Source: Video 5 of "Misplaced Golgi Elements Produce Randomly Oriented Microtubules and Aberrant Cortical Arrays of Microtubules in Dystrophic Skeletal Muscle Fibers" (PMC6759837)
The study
The authors compare microtubules and Golgi elements (small stacks of Golgi cisternae) in skeletal muscle fibres of wild-type mice and mdx mice. The mdx mouse lacks dystrophin and is a model of Duchenne muscular dystrophy. They film tagged microtubule markers in live fibres and also study fixed fibres.

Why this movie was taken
It is one of a set of live recordings of both genotypes; this one is mdx. It shows part of a single fibre from the flexor digitorum brevis, a foot muscle, isolated with collagenase and kept at 37°C. The fibre expresses GFP-tubulin from an electroporated plasmid; green marks microtubules. There is one panel, from a confocal microscope with a 63x objective. The long axis of the fibre runs parallel to the long side of the image. The stated rate is 93 frames per minute (about 0.65 s per frame). The file has 147 frames, about 95 s at that rate, although the paper describes 2 min recordings. No clock or scale bar is visible in the frames checked.

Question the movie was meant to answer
How are microtubules arranged in a living muscle fibre without dystrophin, and what do they do over time?

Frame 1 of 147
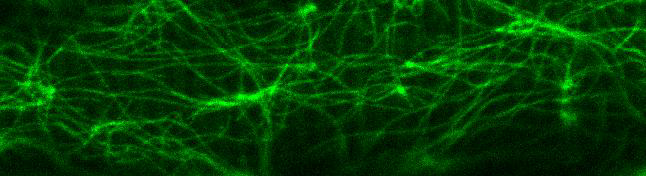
A mature muscle fibre has no single centrosome organising its microtubules. In earlier work on wild-type fibres, small Golgi elements scattered beneath the membrane and around the nuclei nucleate them, and the cortical microtubules form a rough grid of longitudinal and transverse tracks that supports transport and transmits mechanical signals. Dystrophin, which links the cortex to the membrane complex, also binds microtubules and is thought to guide the transverse ones; this mdx fibre lacks it.

GFP-tubulin built into the polymer shows a dense but irregular network here. Long, curving microtubules run mainly along the fibre or obliquely across it, while transverse segments are few and short, so no regular grid is evident. Several tracks merge into thick bundles, probably many microtubules side by side, and one such bundle branches near the middle of the fibre. Other microtubules converge on compact, tubulin-rich foci. These could be nucleation sites on Golgi elements, but bundle crossings or microtubules turning deeper into the fibre would look similar, and no Golgi marker is present to decide.

One frame cannot show polymer turnover. The recording will test whether microtubules grow and shrink, whether new ones follow existing tracks, and whether the bundles and foci persist.

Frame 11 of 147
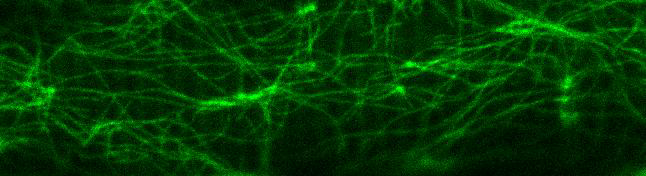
Over roughly 6.5 s, the fibre keeps the framework of its network while single microtubules within it shorten and lengthen. The branched central bundle, the thick bundle near the opposite end and most tubulin-rich foci hold their places, so they are not fleeting crossings, although this is too short to show that their polymer is stable.

Beside the central bundle, an oblique strand that joined it near its branch point is lost progressively: its end retreats toward the bundle over about 2.5 µm in some 3 s (lengths are scaled to the sarcomere spacing, about 1.9 µm). A shift in depth would more likely dim the whole strand together, so depolymerisation of a microtubule, with the bundle outlasting it, is the simplest reading. Midway between the central bundle and the thick bundle, an oblique microtubule with a visible free end has begun to lengthen, so far by about half a micrometre. Across the branch point, a fine track also becomes easier to follow, but without a traceable end.

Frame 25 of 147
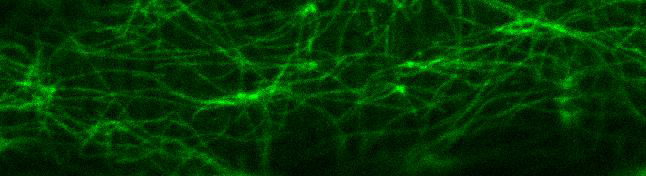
Microtubules at the edges of the central bundle turn over while its core persists, over about 9 s. The transverse branch leaving the bundle near its branch point loses about half of its tubulin signal close to the bundle, first farther out and then closer in, while its outer length stays visible. This order suits one or more microtubules shortening toward the bundle beside others that remain; the fibre as a whole dims by only about a tenth, so bleaching cannot explain it.

Midway between the two thick bundles, the oblique microtubule with a free end extends by about another 1.5 µm along a steady path until it meets a crossing track. Its speed, roughly 0.1 µm/s, is typical of polymer growth. At the central bundle's far end, a short side strand becomes a longer curved one that bends away, mostly within the first 5 s; growth or lateral splaying would look similar there.

The transverse row of foci near the opposite end also changes: its uppermost focus dims, while most other foci and both thick bundles stay put. This supports a lasting scaffold with dynamic members.

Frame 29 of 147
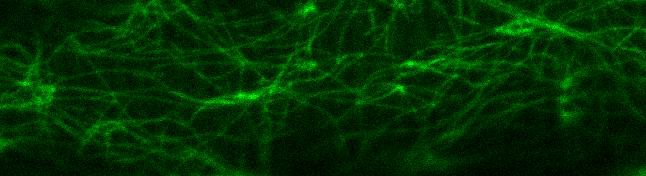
The framework again stays in place over this short interval of about 2.6 s, and no clear reorganisation can be separated from a change in focus. The oblique arm leaving the central bundle weakens by about 15% but remains a continuous track. The bundle's core weakens by about 12% at the same time and fine detail softens across the whole fibre, so the focal plane has probably slipped slightly; this is not good evidence that the arm lost microtubules. The main foci and the thick bundle near the opposite end keep their positions.

At the same branch point, a fine strand running along the fibre becomes easier to trace, and another faint one now links the bundle to a neighbouring crossing. Neither shows a tip advancing step by step. Existing microtubules shifting sideways or into the plane therefore explain them at least as well as new growth, and they do not yet show that microtubules follow existing tracks.

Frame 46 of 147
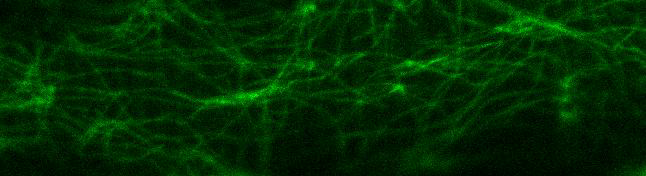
The fibre holds its network in place for another 11 s while fine microtubules around the fixed points rearrange. The foci of the transverse row keep their positions, as do the thick bundle beside them and the central bundle, so these sites have now lasted about 29 s. Such persistence suits anchored structures such as Golgi elements, but does not show that they nucleate microtubules.

At the row's uppermost focus, the thin transverse strand that linked it toward the thick bundle shortens: its far end retreats toward the focus over about 3 µm, at roughly 0.25 µm/s, while the focus stays. A microtubule depolymerising back to this site is the simplest explanation, so the site keeps tubulin after losing one of its connections. A short oblique strand beside it becomes longer and flatter by the end, curving toward the fibre's long axis, but without a traceable tip, so bending or entry into the focal plane is equally possible.

The central bundle's oblique arm varies without disappearing. Gradual dimming and softening of the whole field argue against reading every faint strand as depolymerised.

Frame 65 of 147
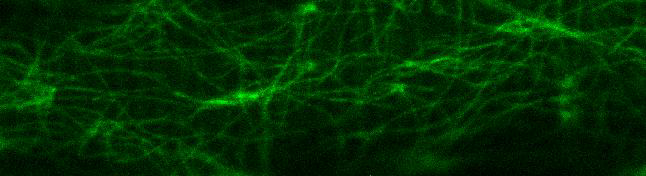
Microtubules crossing the central bundle become more prominent over about 12 s, while the bundle itself stays in place. The base of its transverse branch strengthens modestly from about 4 s on. By about 10 s it lines up with the oblique arm as one nearly continuous track through the branch point. So this branch point is probably partly a crossing, where some microtubules pass over or through the bundle instead of arising from it. In the last few seconds a second strand also becomes clear, diverging from the arm at the same point. The whole fibre sharpens slightly in the second half, so focus contributes to both changes, and neither shows a tracked tip.

Between the central bundle and the thick bundle, the oblique microtubule that grew to a crossing track earlier now shortens back along the same path, by about 2 µm at roughly 0.3 µm/s. Growth followed by faster shrinkage is the pattern of dynamic instability known from other cells.

The transverse row keeps its three foci and both thick bundles have persisted for about 41 s, consistent with a stable scaffold.

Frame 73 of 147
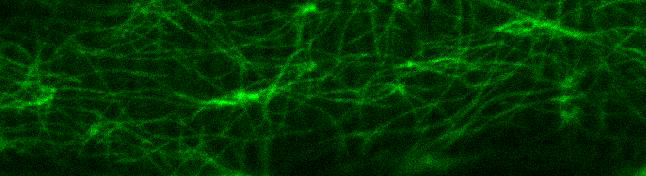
The fibre keeps its scaffold for another 5 s or so, while microtubules around the central branch point rearrange. The inner transverse branch and oblique arm remain one continuous track, and its link to the bundle's core becomes patchier from about 3 s on, which supports the view that some microtubules cross here instead of arising from the bundle. Farther out, a straight microtubule in the branch begins to shorten from its end nearest the bundle, retreating outward by about 1 µm. The second diverging strand persists, so it was not flicker. The whole fibre also sharpens, which makes fine strands easier to separate.

Below the bundle, a microtubule running along the fibre pushes its free end about 0.7 µm farther into an almost empty area, so this growth needs no visible track ahead of it. The arm's outer end resolves into a thin strand bending toward the fibre's long axis, without a traceable tip.

At the fibre segment's far end, a tubulin-rich cluster shows a curved, hook-like strand, by growth, rearrangement or a tilt in depth. The transverse row of foci stays put, and its middle focus becomes more distinct.

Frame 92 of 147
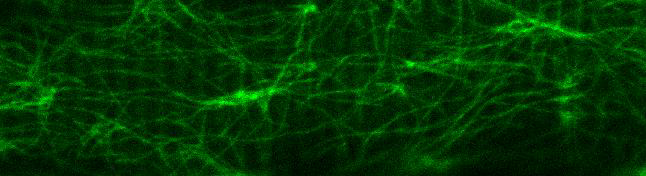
Single microtubules grow and shrink around the central bundle over about 12 s while it extends its dense core into the branch point. The longitudinal microtubule below the bundle keeps growing at about 0.15 µm/s until its end reaches another crossing. The straight microtubule in the transverse branch goes on retreating outward, at about 0.3 µm/s, leaving a short wedge against the bundle. Beyond the arm, a transverse strand also shortens by more than 2 µm. Shrinkage being faster than growth suits dynamic instability.

The patchy gap at the branch point fills mainly from about 4 to 10 s, until tubulin signal runs almost unbroken from core to oblique arm. Here no tip is traceable, so sliding, growth along the bundle or a small change in depth are all possible. The refilled link weakens the earlier case for a simple crossing: microtubules here probably switch between bundling together and separating.

On the bundle's unbranched side, a compact focus loses its tubulin peak by about 6 s and is left as loose strands, and the hook-like strand nearby flattens. The transverse row, by contrast, has persisted for about 59 s, so foci differ in stability.

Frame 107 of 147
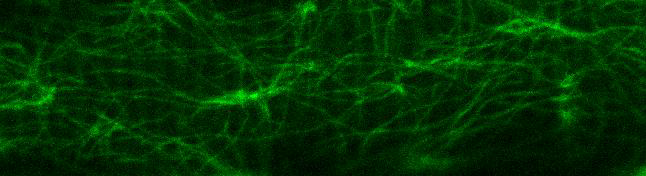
Microtubules around the central bundle change partners over about 10 s while its core persists, and others nearby grow. On the bundle's unbranched side, a short transverse strand lengthens toward the bundle by about 1.2 µm. Beyond the arm, a microtubule that came in transversely curves toward the fibre's long axis and pushes its end forward by about 1 µm. Both grow at roughly 0.13 to 0.14 µm/s, whereas the transverse strand beyond the arm keeps shortening until little of it is left.

At the branch point, the oblique arm loses signal along its outer length, while its inner part broadens into several strands. From about 4 s, an oblique strand across the bundle becomes traceable to the branch point and by the end roughly lines up with the short transverse wedge, which has lengthened slightly and tilted. No tip advances visibly there, and a depth shift remains possible.

Among the loose strands on the unbranched side, a compact tubulin peak reappears by about 8 s. If this is the focus that vanished earlier, that loss did not show the site was transient. The transverse row, now present for about 68 s, keeps three distinct foci.

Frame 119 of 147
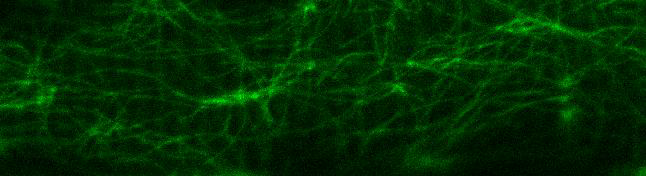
The microtubules leaving the branch point sort into separate paths over about 8 s, while the bundle's core stays put. The broadened inner arm resolves into two main strands: a shallower one heading toward a neighbouring focus, and a steeper one. From about 3 to 6 s the steeper one lines up with a more transverse strand farther out, where the arm earlier bent toward the fibre's long axis. Growth along an existing microtubule or sideways bending could make this connection, but no tip is traceable at this site. Beyond the arm, by contrast, the curving microtubule's end advances by about another 0.8 µm, completing a smooth turn from a transverse to a more longitudinal course.

The transverse wedge persists, and its base now curves toward the arm. The oblique strand that earlier lined up with it has faded near the bundle, so that alignment was brief and does not establish a new crossing path.

On the unbranched side, the reappeared focus loosens again and a long oblique strand nearby fades, by disassembly or a depth change. The transverse row, now followed for about 76 s, keeps its sites although its uppermost focus becomes more diffuse.

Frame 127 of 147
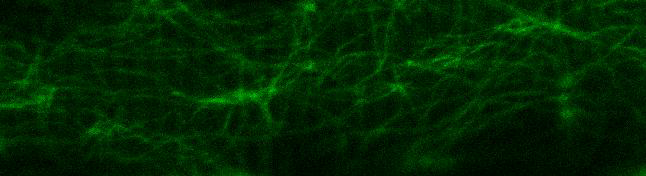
The microtubules on the arm side of the branch point gather into one main path over about 5 s, while the central bundle keeps its place. The steeper strand stays continuous from the bundle outward, whereas the shallower one loses tubulin signal and is only a diffuse trace by the end. Loss of polymer or movement out of the focal plane could explain this; merging with the steeper strand is less certain, because no sideways movement can be followed. The whole fibre dims by about a tenth and softens in this interval, so focus drift or bleaching probably contributes. The bundle's core dims only with its surroundings, which gives no sign that its polymer content changes. The transverse wedge persists and still meets the arm's base, so this site has outlasted several changes of path.

The oblique strand across the bundle briefly reaches toward the branch point again within the first second, then becomes indistinct near it, which supports the earlier caution about a new crossing path.

The transverse row, now followed for about 81 s, keeps its three foci, although they too weaken with the field.

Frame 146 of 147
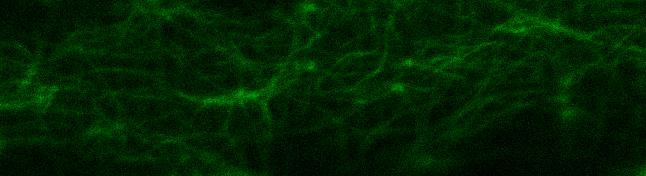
The fibre ends the recording with its scaffold in place and its finer microtubules still rearranging, over about 12 s. The arm's shallower path, nearly lost earlier, returns within about 6 s as faint strands reaching toward the neighbouring focus, then blurs again. The earlier fading was therefore not lasting loss of that route; microtubules probably reoccupy it or move back into focus. By the end the transverse wedge and inner arm look continuous, with weaker signal between them and the bundle's core, again favouring some microtubules passing through this site.

At the bundle's unbranched end, a separate fragment becomes joined to the bundle as a continuous, tapering strand within about 4 s, by growth, sliding or a depth change. A star-shaped focus beyond the arm loses most of its radiating strands but keeps a compact core. The whole fibre is losing sharpness now, so faint strands may be lost from view before they are lost from the cell.

The transverse row has lasted about 94 s, though its upper foci are weaker. Overall, this mdx fibre keeps an irregular network with lasting sites, between which single microtubules have been seen to grow and shrink; whether the sites nucleate them remains unproven.

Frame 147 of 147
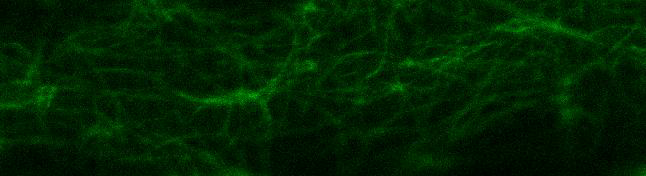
The fibre's network does not visibly reorganise in this last step of about 0.65 s. The central bundle, its transverse wedge and inner arm, the neighbouring foci and the transverse row all keep their places. Small differences in sharpness, such as the focus beside the arm looking more diffuse, are no larger than frame-to-frame flicker and are not evidence of polymer gain or loss. In other cells, microtubule tips typically grow at roughly 0.1 to 0.3 µm per second, so one frame allows an advance near the resolution limit, too little to identify in this dense network.

The star-shaped focus beyond the arm again shows faint short strands, so their loss in the previous note should not be read as lasting disassembly. The movie therefore ends as before, with lasting sites joined by changing connections. Whether Golgi elements nucleate microtubules at these sites would need a Golgi marker and a growing-tip marker.

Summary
A muscle fibre supports its cortex and guides transport with microtubules that, in earlier work, are nucleated by scattered Golgi elements rather than one centrosome. In this mdx fibre, GFP-tubulin marks a persistent framework with changing connections. The central bundle's core, the thick bundle near the opposite end, and the transverse row of three foci last about 95 s. Between them, single microtubules lengthen at about 0.1 to 0.15 µm/s and shorten at about 0.2 to 0.35 µm/s (scaled to a sarcomere spacing of about 1.9 µm). One grows about 2 µm by 16 s and shrinks back at about 34 to 41 s; another retreats to the row's uppermost focus at about 17 to 30 s; a third grows along the fibre until about 60 s. The central bundle's transverse branch loses half the signal at its base by about 15 s, partly regains it by about 41 s, and is reduced to a wedge by about 59 s as a microtubule in its outer part shrinks. Changes in the oblique arm are less certain: growth, sliding, bending and depth shifts could all contribute. The whole field dims and softens until about 36 s, recovers until about 51 s, then falls to just over half its starting signal. The recovery shows that focus drifts, besides any bleaching.

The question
The movie answers much of it. Arrangement is clear: this fibre has a dense, irregular network of curved longitudinal and oblique microtubules, with bundles, foci and few long transverse tracks, and no regular grid (frame 1, still evident in 73 and 119). Only about a tenth of the edge signal here runs within 20° of transverse, against nearly half in one wild-type recording from the same study. Over time, bundles and many foci persist (1, 29, 73, 119, 147), while single microtubules show both growth and faster shrinkage, as in dynamic instability (1 to 25, 29 to 46, 53 to 63, 65 to 92, 92 to 119). At least one grows into an area with no visible track. Whether others follow existing tracks, and whether Golgi elements nucleate them, remain unresolved. One fibre of each genotype cannot show that missing dystrophin causes the disorder.

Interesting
1. The transverse row keeps three foci about 1.4 µm apart throughout (1, 73, 119), even after a microtubule shrinks back to the uppermost one (29 to 46). Microtubule-organising sites may be anchored to a transverse structure such as a Z-line or a nuclear border. Persistence is fairly certain, anchoring speculative. Co-image Golgi, Z-line and nuclear markers; depolymerise microtubules with nocodazole and watch regrowth after washout.

2. One oblique microtubule grows to a crossing track, then shrinks back along the same path (1 to 25, 53 to 63). Contact with other microtubules may help decide when growth stops. The growth and shrinkage are fairly certain, the trigger a guess. Film tubulin with EB3, a growing-tip marker, in fast z-stacks of mdx and wild-type fibres, and compare what tips do at crossings.

3. A microtubule that enters transversely turns toward the fibre's long axis as its end grows (92 to 119). Without dystrophin, transverse tips may lose their guide, or they may be deflected by organelles or other microtubules. The turn is clear, its cause a guess. Label nuclei and mitochondria, and compare how often transverse tips turn in wild-type, mdx and dystrophin-restored fibres.

